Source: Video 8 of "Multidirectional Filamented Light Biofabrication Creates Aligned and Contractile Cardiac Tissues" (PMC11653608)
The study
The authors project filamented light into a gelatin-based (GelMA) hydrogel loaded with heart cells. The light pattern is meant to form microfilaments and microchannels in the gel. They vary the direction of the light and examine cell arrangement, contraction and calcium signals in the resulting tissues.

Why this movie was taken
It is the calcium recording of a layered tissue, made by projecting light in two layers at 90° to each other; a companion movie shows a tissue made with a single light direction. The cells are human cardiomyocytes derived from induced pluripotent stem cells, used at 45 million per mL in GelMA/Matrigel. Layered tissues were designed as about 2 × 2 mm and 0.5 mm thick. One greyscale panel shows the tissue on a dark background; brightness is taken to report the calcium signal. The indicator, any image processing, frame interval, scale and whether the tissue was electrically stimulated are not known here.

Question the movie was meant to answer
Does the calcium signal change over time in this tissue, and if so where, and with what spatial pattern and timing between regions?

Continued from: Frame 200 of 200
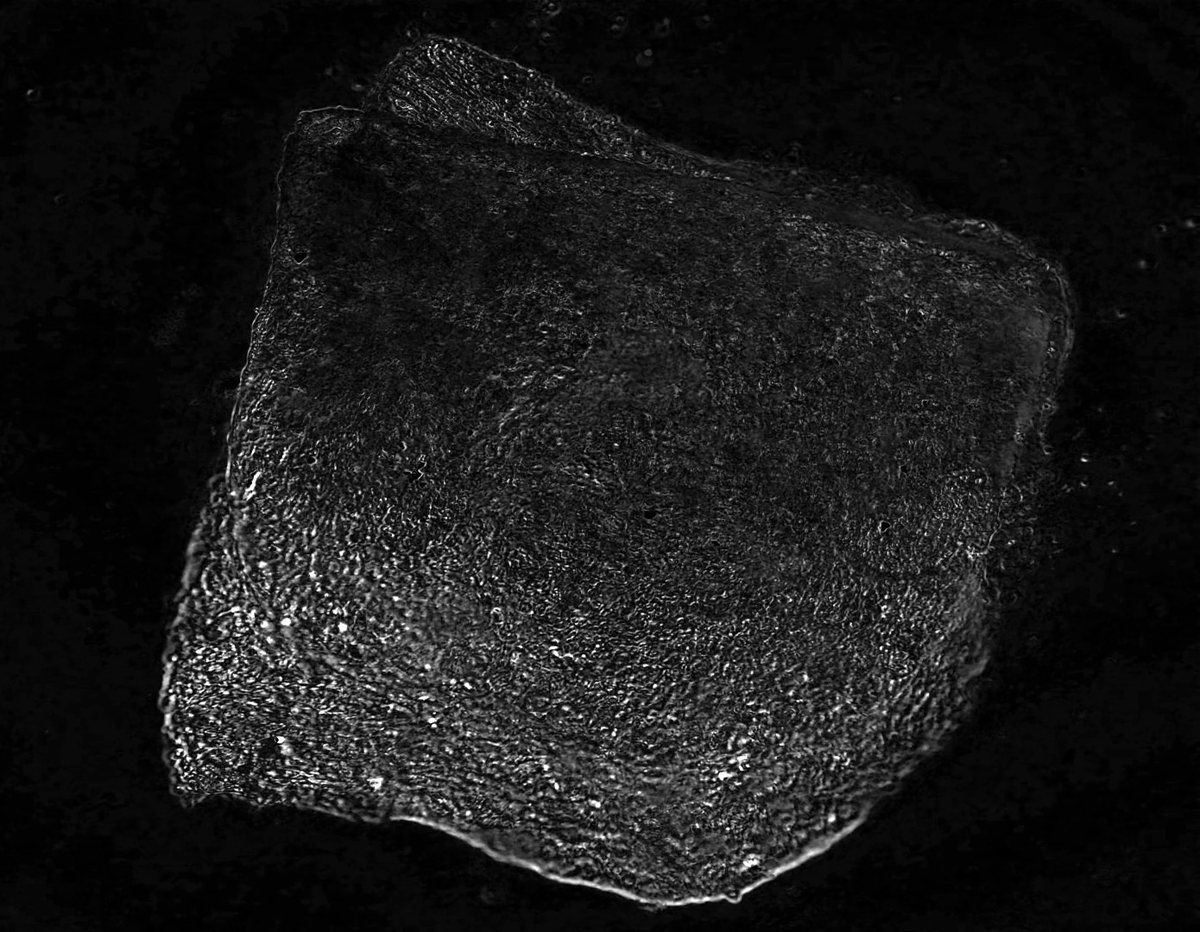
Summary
The slab of human iPSC-derived cardiomyocytes beats throughout the recording as a repeating calcium-contraction cycle. The movie opens in a contracted tissue, which relaxes by about frame 6. Calcium then rises at frame 8 and about every 6.6 frames until frame 200, 30 rises with no missed beat. The cells shorten by the same amount each time, about three percent between landmarks on the two lower flanks.

Within each cycle, diffuse signal fills the lower tissue in about one frame. Shortening follows by about 0.6 of a frame, holds briefly, then reverses mostly over two frames as the signal falls (frames 81-86). Frames 41 and 193 catch calcium up before most shortening, which favours a true transient. In cardiomyocytes generally, L-type entry triggers sarcoplasmic reticulum release, and SERCA and the sodium-calcium exchanger then clear calcium. The matching timing fits this, but none of these molecules was observed. The rhythm could be intrinsic or paced.

Each point is shown relative to its own minimum, and frames appear to be rescaled individually. Resting calcium, true transient height, the speed of early decay and slow dye loss therefore cannot be read.

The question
The calcium signal clearly changes, rhythmically, with a period near 6.6 frames. It is strongest in the lower tissue and weaker in the centre and upper half, which nevertheless brighten in every beat. Frames that catch the start of a rise (14, 34, 87, 146, 166, 186) show the lower tissue leading. At frame 87 it had reached about 40 percent of its rise, the centre and right flank under 30, and the upper half under 20; this corresponds to a delay of only 0.1-0.2 frame. The upper-right strip is later by more than half a frame and peaks about one frame after the lower tissue (frames 81-82, 107-108, 140-141, 180-181, 193-194). Most of the tissue is thus nearly synchronous, with a lower-first order. Wave speed is unknown because the frame interval and scale are unknown, and row-by-row camera readout could mimic part of so short a delay. The single-direction companion fires about every 17 frames, but its brightness also appears rescaled and its timing is unknown, so the effect of crossed layers cannot be judged.

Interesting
1. The upper-right strip repeatedly follows the lower tissue, while tissue just inside it rises with the upper half. Slow conduction into the margin could explain this, but the strip brightens as the slab shortens, so refocusing or bunching could too. Confidence is high for the order and low for the cause. Fast imaging with contraction blocked by blebbistatin, then pacing from the opposite side, would test it; optical mapping is known to be very susceptible to tissue motion [PMC7264405], and in zebrafish hearts suppressing contraction itself raised calcium [PMC11118826].

2. The upper half responds weakly in every beat. It could hold fewer or poorly loaded cells or lie out of focus; poor coupling is less likely, since it rises almost with the rest. Confidence is high that the visible signal is weak and low as to why. Ratiometric calcium imaging, which cancelled motion artefacts in beating zebrafish hearts [PMC8771564], with optical sections and troponin staining, would separate these.

3. Lower-left and lower-right landmarks both move inward during each beat, and many also move upward. Shortening may act along more than one direction, as crossed layers might produce, but a free gel could also do this. Confidence is low, because few landmarks can be followed in the upper half. Strain mapping by depth, compared with single-direction and unpatterned tissues, would test it.

